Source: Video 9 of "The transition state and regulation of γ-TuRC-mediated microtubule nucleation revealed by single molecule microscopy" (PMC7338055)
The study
The authors attach purified γ-tubulin ring complexes (γ-TuRC, from Xenopus laevis egg extract) to coverslips, add fluorescent tubulin, film microtubules forming, and test how other proteins affect this. It is a cell-free assay with purified components.

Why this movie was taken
It tests two microtubule-associated proteins, MCAK (known to act on the microtubule lattice) and Stathmin (known to bind free tubulin dimers). Four panels, each a field of immobilised γ-TuRC given 10.5 µM bovine brain αβ-tubulin. Top: without (left) or with (right) 10 nM MCAK. Bottom: without (left) or with (right) 5 µM Stathmin. Each left panel is the control for the panel on its right. Greyscale shows fluorescent tubulin (about 5% Cy5-labelled), imaged by TIRF microscopy at about 33.5 °C. The printed clock runs from 150 to 348 s, counted from the start of the reaction; frames appear to be about 2 s apart. Scale bar 10 µm.

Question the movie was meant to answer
Does adding MCAK or Stathmin change microtubule formation from γ-TuRC, compared with the matching control, and if so how?

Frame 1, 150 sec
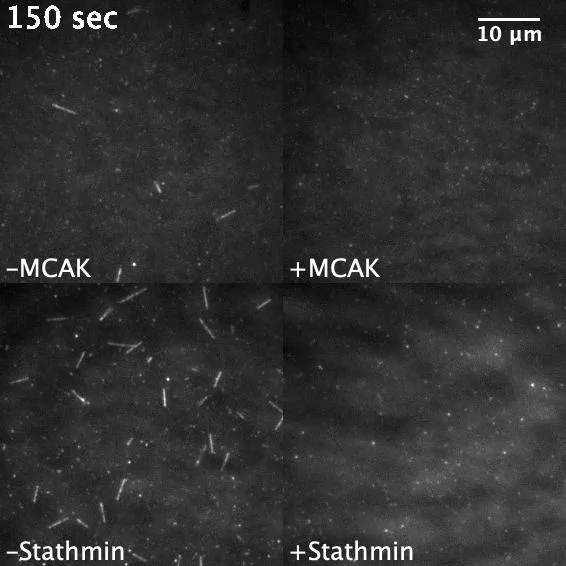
The system is microtubule nucleation reduced to its core parts: γ-TuRC fixed to glass and αβ-tubulin in solution. γ-TuRC presents a ring of γ-tubulins that αβ-tubulin dimers bind side by side. Other work shows that several dimers must assemble together before the nascent lattice is stable; after that, the plus end elongates while γ-TuRC holds the minus end. The two added proteins attack different steps. MCAK, a kinesin-13, destabilises lattice ends by bending protofilaments, whereas Stathmin sequesters dimers, two per molecule, so 5 µM could tie up most of the 10.5 µM tubulin.

By 150 s both controls have passed the nucleation barrier. The Stathmin control carries roughly 25–30 straight microtubules, mostly 2–4 µm long, while the MCAK control has only about five. Their different starting activity, perhaps from γ-TuRC density or preparation, is why each treatment must be judged against its own partner. Neither treated field holds a clear microtubule, only puncta, which could be small tubulin assemblies or tubulin stuck to the glass; γ-TuRC itself is not visible in this channel. One frame cannot tell whether nucleation is blocked, merely delayed, or followed by rapid loss, and the sparse MCAK control makes that comparison weaker so far.

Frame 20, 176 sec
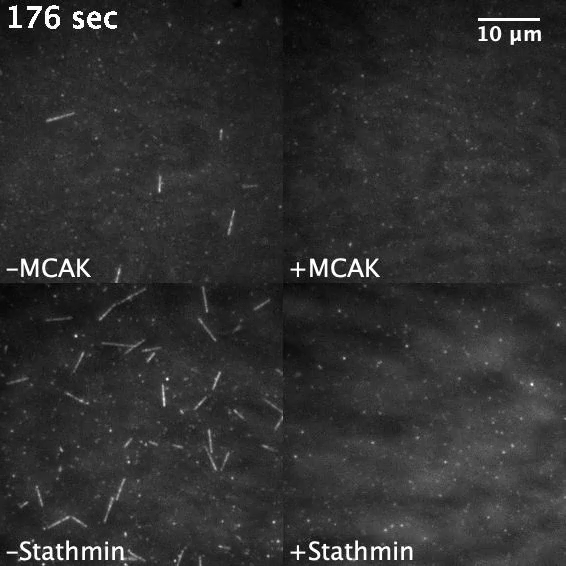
In both controls, γ-TuRC-nucleated microtubules are elongating while a few new ones form, so the tubulin there is active and the nucleation barrier is still being crossed. Three microtubules in the MCAK control swing about one fixed end while the other extends, adding roughly 0.5–0.8 µm in 26 s, or 1–2 µm/min. This fits a minus end held by γ-TuRC and a free plus end adding dimers, with the swing probably thermal. One new short microtubule joins that field early on and lengthens slowly; the Stathmin control gains several, with no clear collapse of existing ones.

With MCAK or Stathmin, still no filament forms, even briefly. That weakens the idea of visible growth followed by rapid loss, and favours a block before or very soon after nucleation. MCAK could still be dismantling nascent lattices too short to resolve, and Stathmin probably keeps free dimers too scarce. A long delay remains possible.

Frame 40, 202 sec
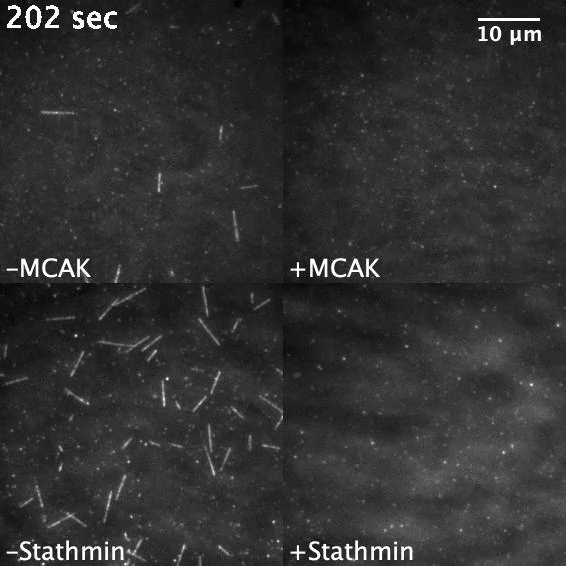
In both controls, γ-TuRC is still starting microtubules while those already formed keep adding tubulin. The two longest filaments in the MCAK control gain about 0.6 and 0.9 µm in 26 s, roughly 1.5–2 µm/min and similar to before, so elongation has not visibly slowed and free dimers are probably not yet limiting. They still swing about one end. The Stathmin control gains several short microtubules among the older ones. At least one is already about 2 µm long when first seen, too long for a few seconds' growth at that rate, so it may have tilted down into the thin TIRF layer rather than just nucleated. No established filament clearly collapses.

With MCAK or Stathmin, puncta persist but none extends into a filament. Another 26 s without growth makes a brief delay less likely, although the few nucleation events in the MCAK control still limit that comparison. The blank fields look alike and cannot by themselves separate lattice disruption from dimer sequestration.

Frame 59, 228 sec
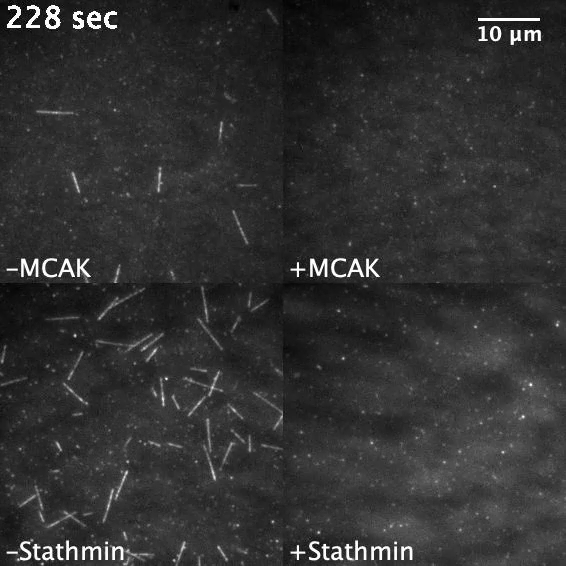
Γ-TuRC-nucleated microtubules in both controls are still elongating at close to the earlier rate. In the MCAK control, the longest two gain roughly 0.7–0.9 µm in 26 s, close to 2 µm/min, so free tubulin is still plentiful. Some apparent newcomers are not fresh nucleation. A microtubule about 3 µm long drops into this field at 218 s and then shifts by as much as 3 µm, both ends moving together, so no γ-TuRC seems to hold it to one spot and it probably landed already grown. In a human γ-TuRC assay, microtubules landing from solution also appeared suddenly and often drifted along the glass (PMC7280788). One of nearly 6 µm appears across an older filament in the Stathmin control at 216 s, also too long to be new. Another there comes and goes at the same place between 210 and 226 s, which fits a tethered filament tipping in and out of the thin TIRF layer rather than collapsing. Shorter arrivals may be true nucleation.

With MCAK or Stathmin, still no clear filament forms. At 10 nM, MCAK is about a thousandfold scarcer than tubulin, so it cannot work by soaking up dimers; it probably acts catalytically on nascent lattice ends. Stathmin, at 5 µM, is abundant enough to sequester most dimers.

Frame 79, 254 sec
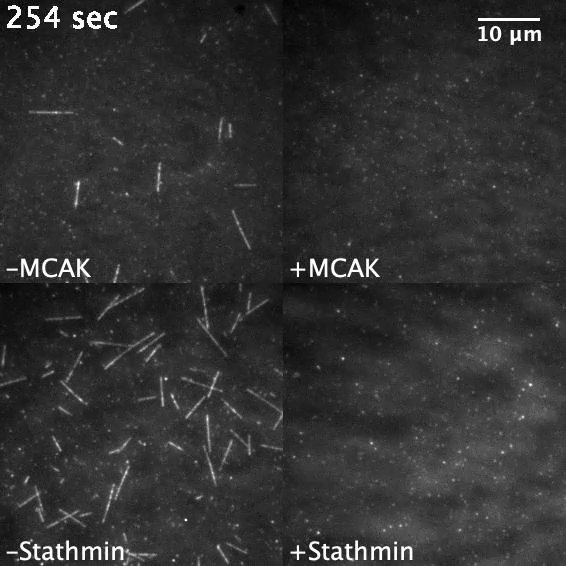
The controls still have enough free dimers for γ-TuRC to start microtubules and for plus ends to grow. The two longest filaments in the MCAK control gain about 0.9–1.1 µm in 26 s, roughly 2–2.5 µm/min, so elongation is no slower than before. Several short microtubules join both controls and stay for successive frames, as new nucleation would; one of about 3 µm entering at the field edge probably arrived already grown. The microtubule that landed in the MCAK control slides about 2.5 µm with both ends moving while it lengthens from about 3.5 to 4.4 µm, so it grows without a fixed anchor.

In the Stathmin control, what looks like one filament of nearly 10 µm is probably two overlapping ones. Its outer half drops out at 244 s and is back in line by 246 s, while the older half stays in focus. Regrowing several micrometres in 2 s is impossible at the measured rate, and a microtubule is too stiff for half of it to bend away, so a second tethered filament probably tipped out of the TIRF layer and returned.

With MCAK or Stathmin, many puncta hold their places without extending, so those are more likely stuck tubulin than growing nuclei. The MCAK control now carries about ten microtubules against none, which strengthens that comparison.

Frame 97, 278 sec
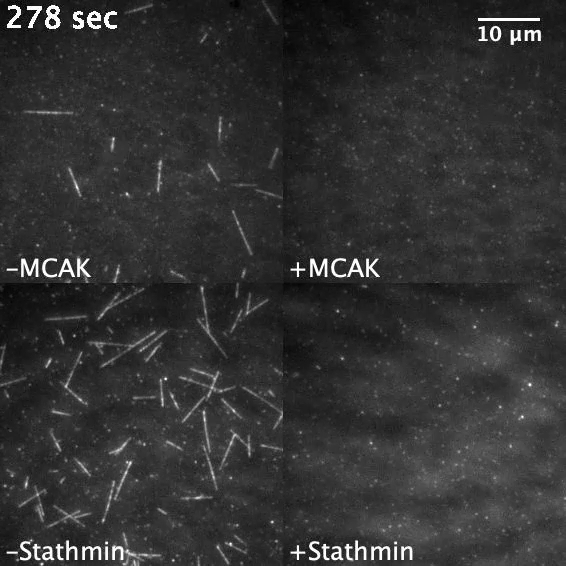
Γ-TuRC-nucleated microtubules in the controls keep elongating at a steady rate. In the MCAK control, the longest two gain about 0.8–1.1 µm in 24 s, or 2–2.9 µm/min, each from one end while the other stays put. Supply of dimers at plus ends still appears ample.

More filaments become visible, but their number overstates new nucleation. Two of 3–4 µm or more enter the MCAK control together at 266 s near the field edge; one soon settles, while the other turns and shifts with both ends moving, so it is probably a landed microtubule that nothing holds. A third, about 4 µm long, is visible only at 260–262 s. In the Stathmin control, one of about 5 µm abruptly joins at 264 s. Each would need over a minute to grow. A 2 µm neighbour in the MCAK control blurs and drops out at 256–258 s, more like swinging up from its anchor than shortening. The microtubule that slid earlier stops moving by about 266 s, probably because it has stuck to the glass.

With MCAK or Stathmin, puncta persist without extending. Because several dimers must assemble together on γ-TuRC, Stathmin could suppress nucleation steeply even without capturing all the tubulin. With no microtubules present, effects on established growth remain untested.

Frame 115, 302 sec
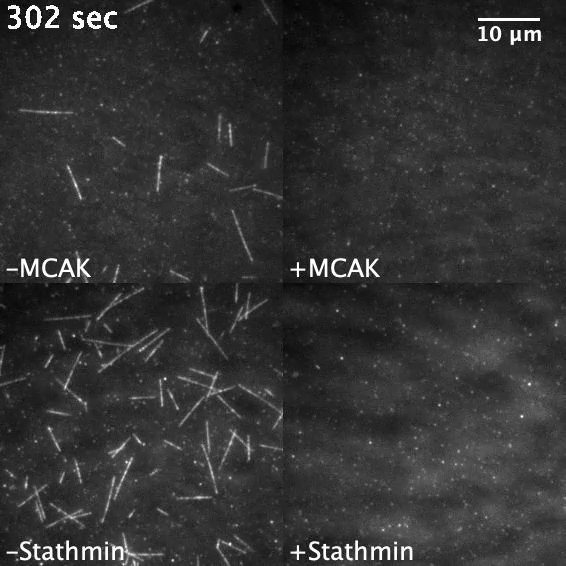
One microtubule in the Stathmin control undergoes catastrophe, the switch from growth to rapid loss. It had been lengthening at about 1.8 µm/min, stalls at nearly 7 µm from about 280 s, then from 298 s its free end runs back about 1.7 µm by 302 s, near 25 µm/min. The rest stays bright and in place, so this is true shortening rather than tilting; the GTP cap was probably lost. Elsewhere in both controls, γ-TuRC-nucleated microtubules continue elongating; the longest two in the MCAK control gain about 0.8 and 1 µm in 24 s.

That field also gives stronger support for tethering. A roughly 2 µm filament vanishes at 282 s and is back at a new angle from the same anchor by 294 s. Its neighbour, lost from view at 258 s at about 2.3 µm, returns by 294 s from the same fixed end at about 3.4 µm, so it kept growing at nearly 2 µm/min outside the TIRF layer. The 4 µm filament seen at 260–262 s reappears at 282 s in the same place and at the same length. By contrast, the loose microtubule near the field edge wanders over several micrometres while it lengthens.

With MCAK or Stathmin, no filament emerges, so each block outlasts continuing nucleation in its control.

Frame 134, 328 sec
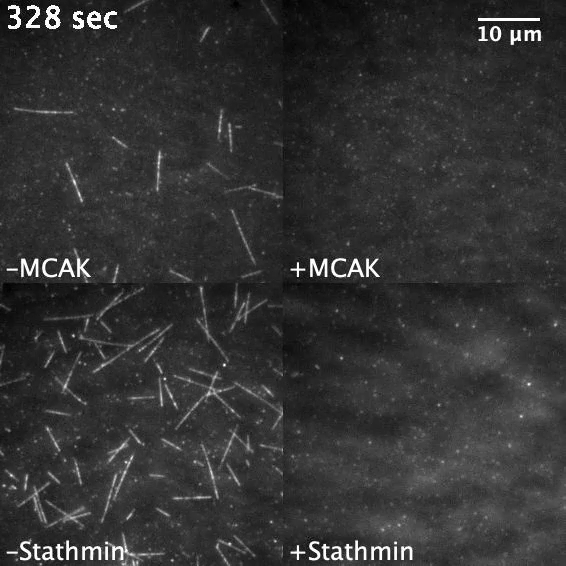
The microtubule in catastrophe in the Stathmin control keeps shortening toward its fixed end, still at about 25 µm/min, and is gone by 310 s with no rescue. At that speed nearly a micrometre of lattice disappears between successive frames, so if MCAK sets off the same kind of collapse, a nascent microtubule could form and vanish unseen. Other γ-TuRC-nucleated microtubules in both controls are still elongating with tubulin to spare: in the MCAK control, the longest two gain about 0.9 and 0.6 µm in 26 s, roughly 1.4–2.1 µm/min. A micrometre of lattice holds only about 1,600 dimers, so these filaments probably barely dent the supply.

The loose microtubule of 4–5 µm in the MCAK control turns at 306 s and drifts partly out of the field from 310 s, so it leaves by moving rather than by shortening. Several short filaments join the Stathmin control and stay, consistent with ongoing nucleation, though a 3–4 µm arrival was probably already grown.

With MCAK or Stathmin, the puncta remain but none elongates. The Stathmin control now holds more than twice its starting number of microtubules, roughly 70 against 25–30, so the treated fields stay empty through a period of rising yield in their partners.

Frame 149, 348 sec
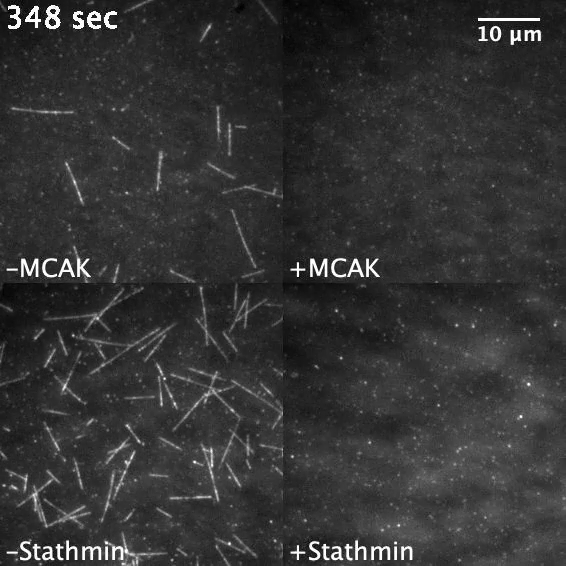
Γ-TuRC-nucleated microtubules in both controls grow to the end. In the MCAK control, the longest two gain about 0.4–0.6 µm in 20 s, or 1.2–1.8 µm/min, toward the slow end of the earlier range, which is too small a change to show tubulin depletion. A stub beside one pair there extends from about 1 to 1.7 µm, consistent with plus-end growth from a recent nucleus. In the Stathmin control, a short filament grows from a spot first seen at 332 s and stays, probably new nucleation, whereas two of 3–4 µm that appear at 342 and 346 s probably arrived already grown.

With MCAK or Stathmin, puncta persist and no clear filament forms by 348 s. Each protein therefore prevents visible microtubule formation from γ-TuRC throughout this window, though delay beyond it remains possible. The Stathmin result is stronger because its control is denser. The same empty outcome probably has two causes: MCAK destabilising nascent lattices, Stathmin withholding dimers. Testing that would require varying free tubulin or adding preformed microtubules.

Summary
Γ-TuRC on glass templates microtubules: αβ-tubulin dimers assemble on its γ-tubulin ring and, past a cooperative barrier known from other work (PMC7280788), the plus end elongates while γ-TuRC probably holds the minus end. At 150 s both controls were already active, with about five microtubules in the MCAK control and 25–30 in the Stathmin control. By 348 s both had roughly tripled, to about 17 and 75–80. Some newcomers landed or tipped into view already grown, so these numbers overstate new nucleation.

The two longest filaments in the MCAK control grew from about 3–4 to 10 µm, averaging near 2 µm/min, with no clear depletion of tubulin. They extended from one end and swung about the other. Back-extrapolated at that rate, they started within about the first minute. One microtubule in the Stathmin control stalled, then shortened at about 25 µm/min from 298 s and was gone by 310 s: a catastrophe.

With MCAK or Stathmin, no clear filament appeared between 150 and 348 s, only puncta that did not extend. MCAK probably dismantles nascent lattice; Stathmin probably withholds dimers.

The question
Yes: 10 nM MCAK and 5 µM Stathmin each abolish visible microtubule formation from γ-TuRC during this window. The movie answers whether formation changes clearly, and how only partly. The 150 s frame already shows the contrast, and 202, 254, 302 and 348 s show it persisting as both controls gain microtubules. The Stathmin comparison is stronger because its control is denser. One field per condition cannot show reproducibility, or exclude a longer delay, brief growth before 150 s, or nuclei lost between frames. This movie has no γ-TuRC-free field, but in the same study's Video 4 tubulin alone at 10.5 µM shows puncta and no clear microtubules by 449 s, so the control microtubules probably depend on γ-TuRC. Both treated fields look alike, so lattice destabilisation by MCAK and dimer sequestration by Stathmin come from other work, not from these frames.

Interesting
1. Growth at only one end, with an exception. In the two longest filaments of the MCAK control, bright speckles keep their distance from the fixed end (about 3 and 2 µm) from 150 to 348 s, even as the filaments swing, so they belong to the lattice and only the far end grows. This fits a capped minus end, as shown for human γ-TuRC (PMC7280788). The microtubule that landed at 218 s slid with both ends moving and later seems to lengthen quickly at one end and slowly at the other, as an uncapped one would. Sure of the first, moderately sure of the second. Test: label γ-TuRC and look for it on landed microtubules.

2. Flexible anchorage. Filaments swing about one end, and one left the TIRF layer at 2.3 µm and returned to the same anchor about 36 s later at 3.4 µm, so it grew while out of view. The joint could be a compliant γ-TuRC–surface tether or a flexible γ-TuRC–lattice contact. Sure of the pivoting, unsure of its site. Test: vary the linker and measure angular fluctuations.

3. Rare catastrophe. I saw one definite case in either control over 198 s; most other sudden losses fit tipping or drifting. At its shortening rate a nascent microtubule of under a micrometre would vanish within one 2 s frame, so MCAK could be destroying new lattice unseen. Sure of the event, unsure of the link to MCAK. Test: faster imaging at early times, then MCAK or Stathmin added to established microtubules, separating effects on nucleation from effects on growth.

